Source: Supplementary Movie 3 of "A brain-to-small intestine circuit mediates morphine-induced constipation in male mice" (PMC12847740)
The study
The authors examine how the opioid morphine affects the gut in male mice, and whether brain neurons connected to the small intestine are involved. They use viral tracing, calcium imaging, and manipulation of selected neurons.

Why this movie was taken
To watch the activity of neurons in the paraventricular nucleus of the hypothalamus (PVN) that project to the dorsal motor nucleus of the vagus (DMV), in freely moving C57 mice. A retrograde Cre virus was injected into the DMV and a Cre-dependent GCaMP6m virus into the PVN, so that the calcium sensor is expressed in DMV-projecting PVN cells (grey scale, brighter when calcium rises). Imaging is through an implanted GRIN lens (0.5 mm diameter) with a miniature microscope. Left panel: labelled Pre-Morphine; right panel: labelled Post-Morphine. Playback is labelled 2x speed; the printed clock runs from 00:00:00 to 00:40:24, most likely about 40 s (units not stated). Each panel has a scale bar, length not stated.

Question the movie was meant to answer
Does the calcium activity of these neurons differ before and after morphine, and if so how?

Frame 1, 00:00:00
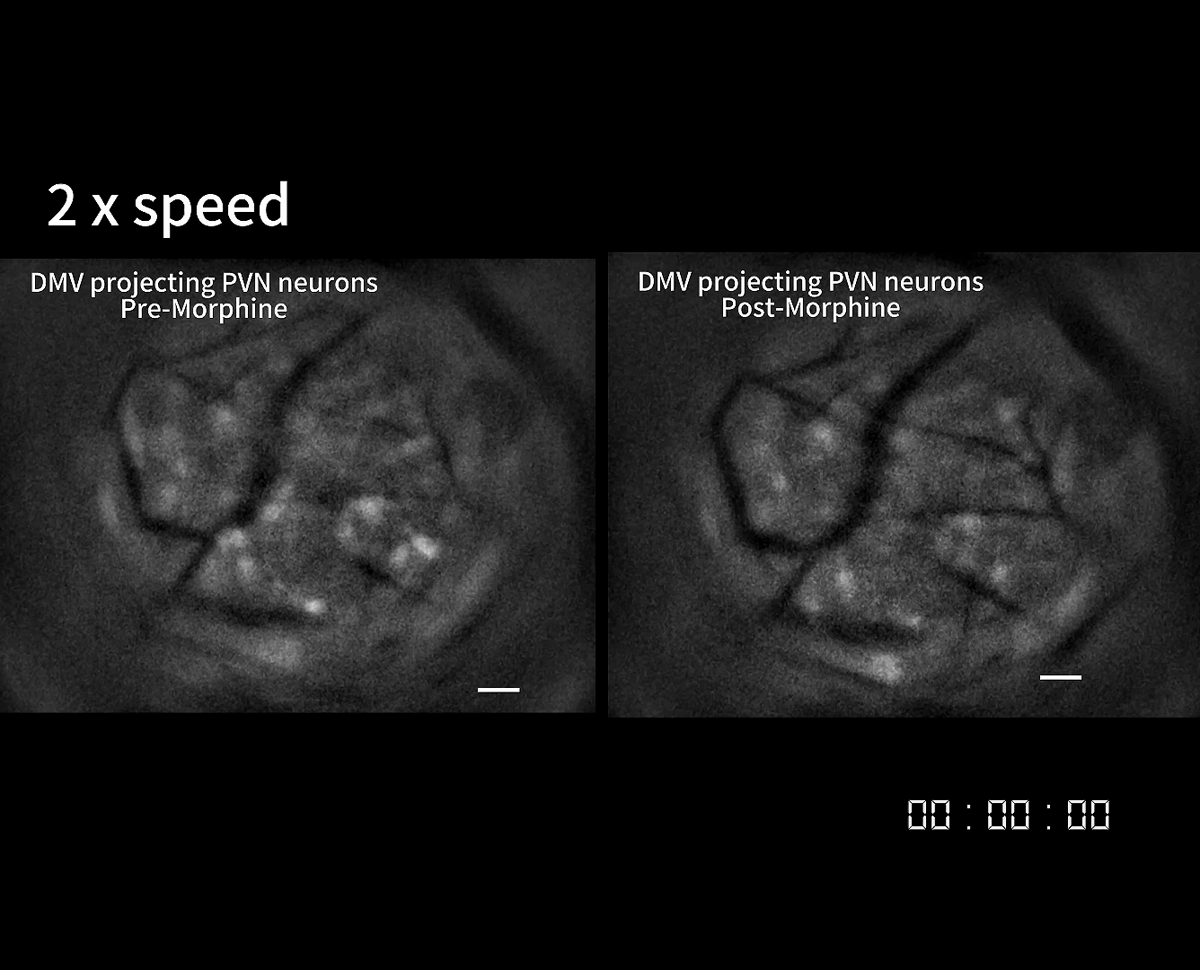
The cells filmed here are hypothalamic neurons of the PVN whose axons reach the DMV, the brainstem nucleus that holds the vagal motor neurons supplying the gut. Retrograde Cre limits GCaMP6m to this output pathway. In other work, PVN inputs to the DMV include glutamatergic and oxytocin neurons that tune gastrointestinal motility and secretion. When such a neuron fires, calcium enters mainly through voltage-gated channels and GCaMP brightens, decaying over roughly a second, so the sensor follows bursts better than single spikes. Morphine could silence these cells through Gi-coupled mu receptors, which open potassium channels and reduce transmitter release, or could excite them by suppressing their GABA inputs; the movie tests which effect dominates.

Blood vessels, dark because haemoglobin absorbs light, form nearly the same branching pattern in both panels, so the same patch of tissue is probably being compared. Before morphine, several somata stand out between the vessels, with the brightest in the clusters below the main vessel, suggesting raised calcium in a subset of cells. After morphine, fewer cells stand out and most are dimmer, although some remain bright. One frame cannot separate activity from resting calcium or sensor level, and the sharper vessels after morphine suggest a slightly different focal plane.

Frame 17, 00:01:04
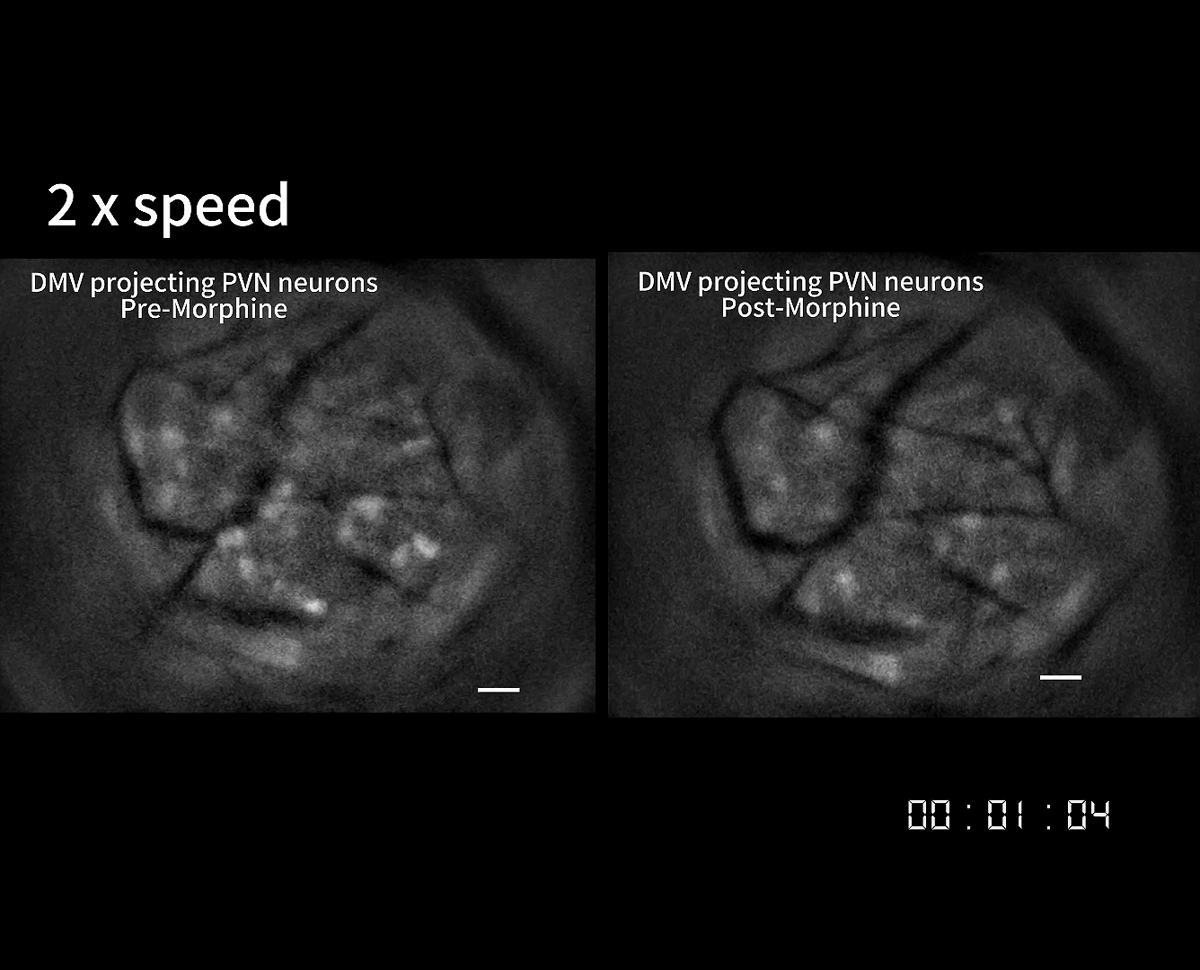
Before morphine, one DMV-projecting neuron fires a clear burst while others change much less. Within the vessel-bounded patch beside the main vessel, the outer soma, which had barely stood out, brightens steeply from about 00:40 and peaks near 01:04, while the upper soma and the elongated one below it change little. A focus shift is therefore less likely than calcium entry during a burst. A soma along the main vessel brightens early, near 00:30, and then partly dims, as expected when calcium is cleared after firing. The activity is not wholly separate, because the bright cell at the tip of the lower vessel and a soma beside the main vessel also gain late in the interval. The vessels darken a little at that moment, so a small optical change may contribute to these weaker rises.

After morphine, the same few somata remain visible and none clearly lights up; the elongated one in the matching patch fades slightly. This fits reduced spiking, probably through opioid inhibition of these cells or their excitatory inputs. However, if the clock is in seconds, the interval is only about a second, and a quiet stretch this short could occur by chance.

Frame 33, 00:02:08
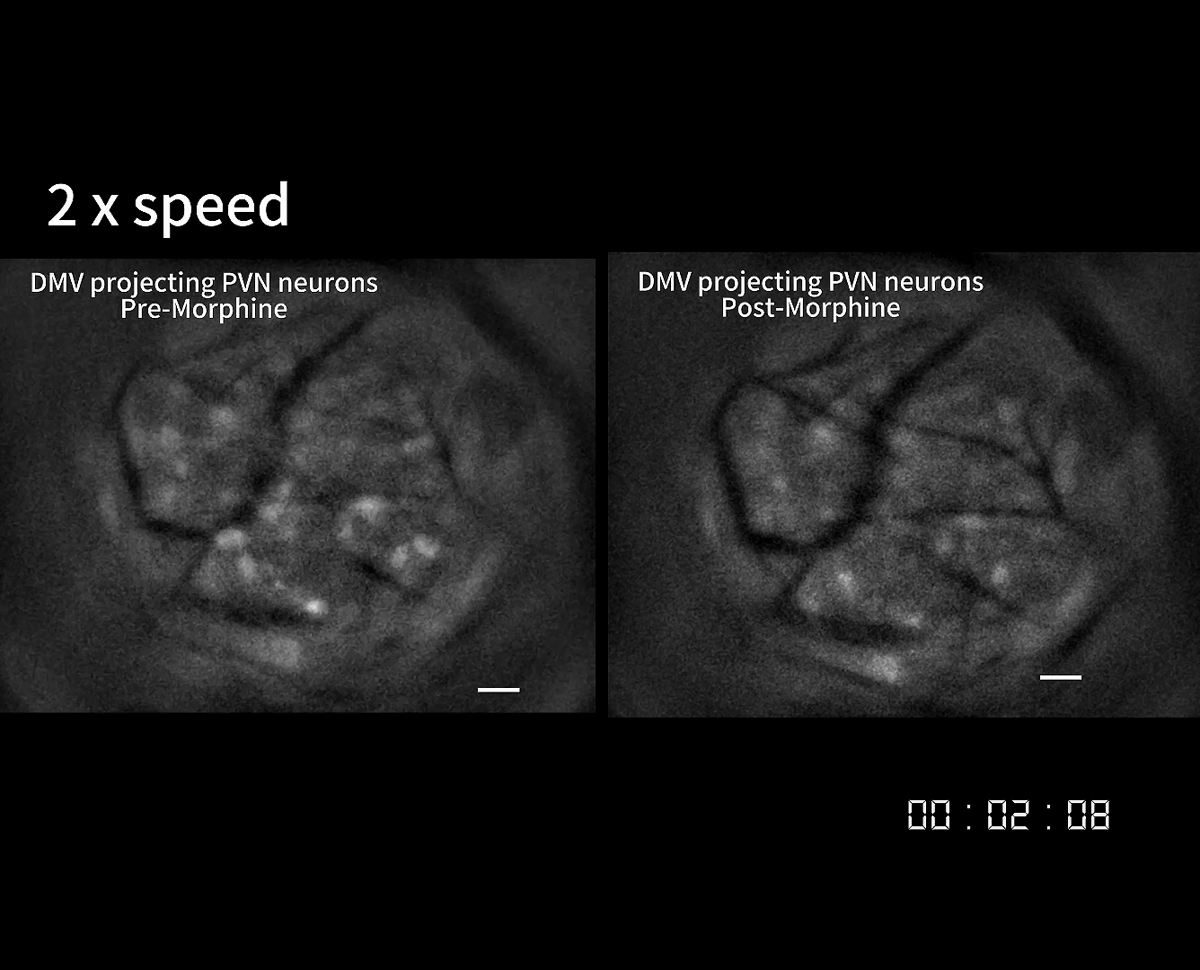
Before morphine, a few DMV-projecting neurons are coming down from raised calcium, and no new burst is clear. In the vessel-bounded patch, a soma that began bright fades progressively, while another soma in the same patch holds nearly steady. In the bright cluster on the other side of the main vessel, one cell of an adjacent pair also dims, mostly in the first half of the interval, while its partner changes less. This cell-by-cell fall fits a pause or slowing of firing, with pumps and exchangers probably clearing calcium as GCaMP6m releases it. If the clock is in seconds, the pace suits the sensor's decay. A small focus shift may add to the dimming, since some vessel edges also soften, but it would not easily spare close neighbours.

After morphine, the same few somata persist without a clear rise or fall. Their steady glow may be resting calcium or sensor level, so it does not show continued firing. The contrast still fits reduced activity, but the sample remains very short.

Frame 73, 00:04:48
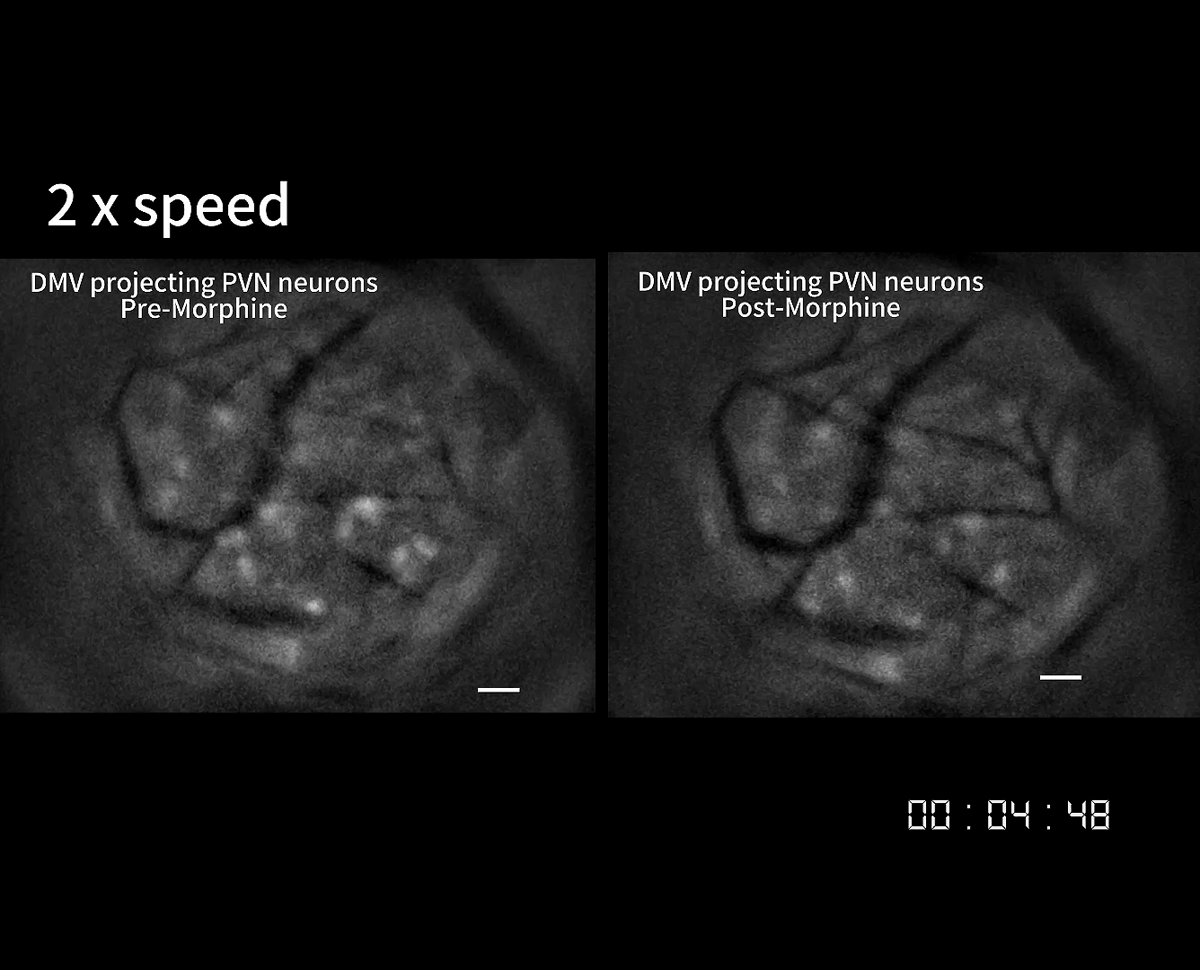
After morphine, a DMV-projecting neuron fires the first clear burst of that recording, so these cells can still be excited. A soma at the upper edge of the group beside the main vessel is almost absent at first, brightens abruptly between about 02:24 and 02:56, stays high until about 04:08 and then begins to fade. Its neighbours and the vessels around it do not change with it, so calcium entry during spikes is the likely cause. The plateau suggests that firing continued for a time. Its position among the vessels matches the soma that brightened and dimmed along the main vessel before morphine, so it is probably the same neuron. The other visible somata hold steady or fade slightly.

Before morphine, cells keep changing separately. The soma at the lower corner, where the main vessel meets its branch, dims, and so do the bright cell at the tip of the lower vessel and the soma at the upper edge of the group. In the far cluster, one of the lower somata rises from about 02:24 while its bright neighbour fades, and the upper soma also gains. Such opposite changes between close neighbours fit different synaptic inputs better than focus.

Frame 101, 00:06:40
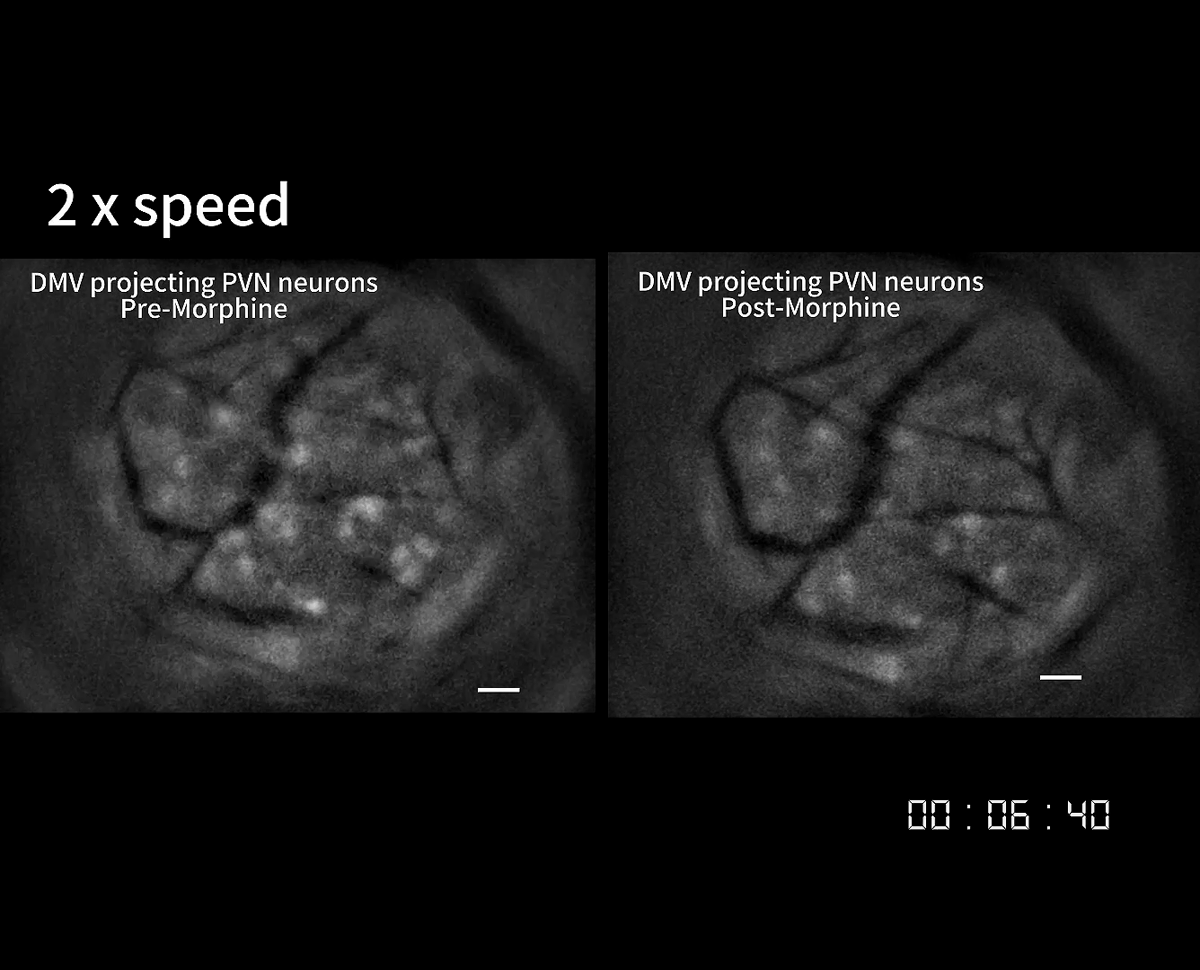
Before morphine, another DMV-projecting neuron is becoming active, so the falls seen earlier were not the start of a general shutdown. A soma beside the main vessel, across from the vessel-bounded patch, gains a little near 05:00, then climbs steeply from about 06:20 and is brightest at the end. A few early spikes followed by denser firing would explain this two-step rise. Other cells join at different times: one soma in the group just below brightens from about 05:00, the bright cell at the lower vessel tip recovers to a peak near 06:10, and one of the lower somata in the far cluster starts to rise at the end. Neighbouring cells may share some excitatory drive, but their timing is staggered. The vessels also gain contrast in the last part of the interval, so an optical change could contribute to the weaker rises; it explains the strongest, localised one less easily.

After morphine, the soma at the upper edge of the group, which had fired near 02:40, continues to fade as calcium is cleared, and no other cell is clearly recruited. Bursting therefore appears rarer, although the two panels are separate recordings and cannot show morphine's action directly.

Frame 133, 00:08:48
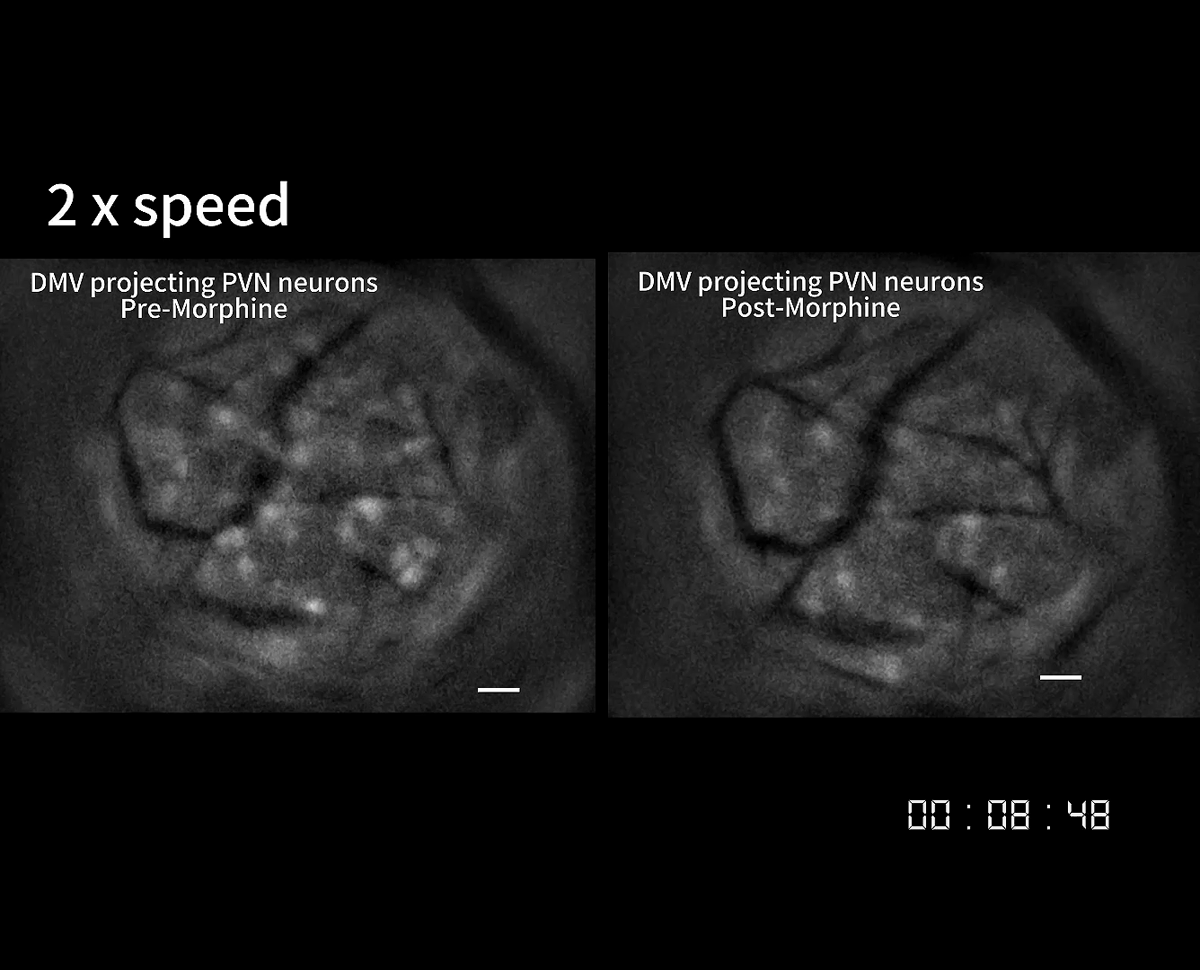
Before morphine, activity in the DMV-projecting neurons shifts to the far cluster. One of its lower somata climbs steeply from about 06:30, holds to about 08:00 and rises again to a peak near 08:25, one of the largest transients so far. The two-step climb suggests two bouts of spiking, with calcium entering again before the first load was cleared. The soma beside the main vessel, across from the vessel-bounded patch, peaks near 07:00 and then fades steadily, so that by the end it has lost about half of its gain though it still stands out. Its rise and fall support a real calcium transient, with firing slowing and pumps and exchangers clearing calcium faster than it enters. The bright cell at the lower vessel tip dims only slightly. One cell decays while the other reaches its peak, so they are not following one shared optical change.

After morphine, the soma that had fired earlier keeps fading, and a faint spot in the far cluster gains modestly from about 07:10. No rise there is comparable in size or speed, which again fits rarer bursting without excluding sparse spiking.

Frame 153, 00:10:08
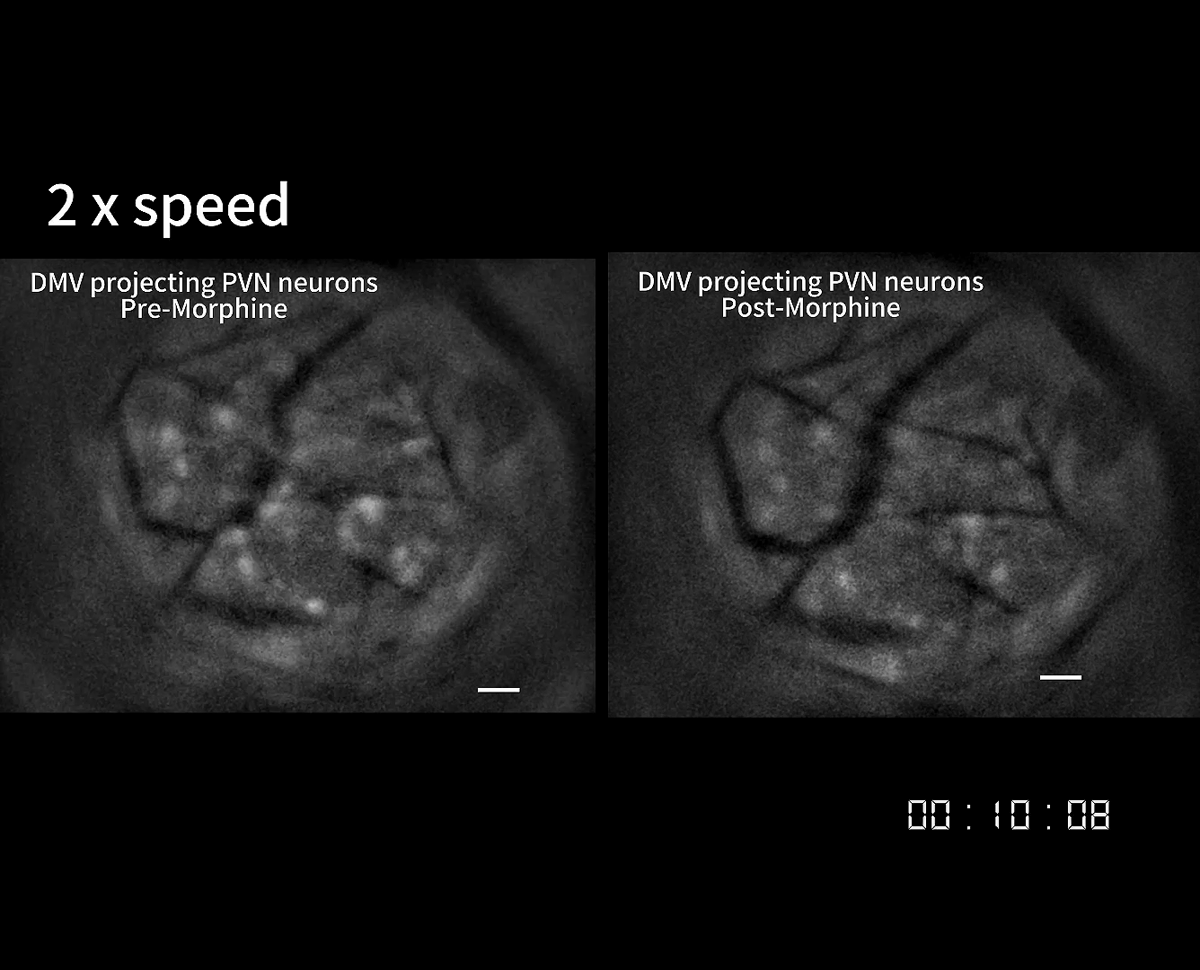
Before morphine, two DMV-projecting neurons fire brief bursts at nearly the same time. On the outer side of the vessel-bounded patch, the soma that had burst near 01:04 brightens abruptly between about 09:00 and 09:20, then fades gradually but stays above its starting level. Close to the same moment, a small soma at the upper edge of the group beside the main vessel also appears abruptly and persists. A fast rise and slower fall is expected when spikes open voltage-gated calcium channels and GCaMP6m then releases calcium as the cell clears it. The vessels keep their contrast during these rises and the other bright soma in the patch changes little, so a focus shift is an unlikely cause. The near coincidence may reflect a shared input or chance, and a single pairing cannot tell which.

Elsewhere, the soma that had peaked in the far cluster dims steadily while the upper one stays bright, and the soma across from the patch fades further, so separate cell histories continue.

After morphine, the far cluster shows only small fluctuations and no visible soma shows a comparable transient, consistent with reduced bursting, though sparse spikes could go undetected.

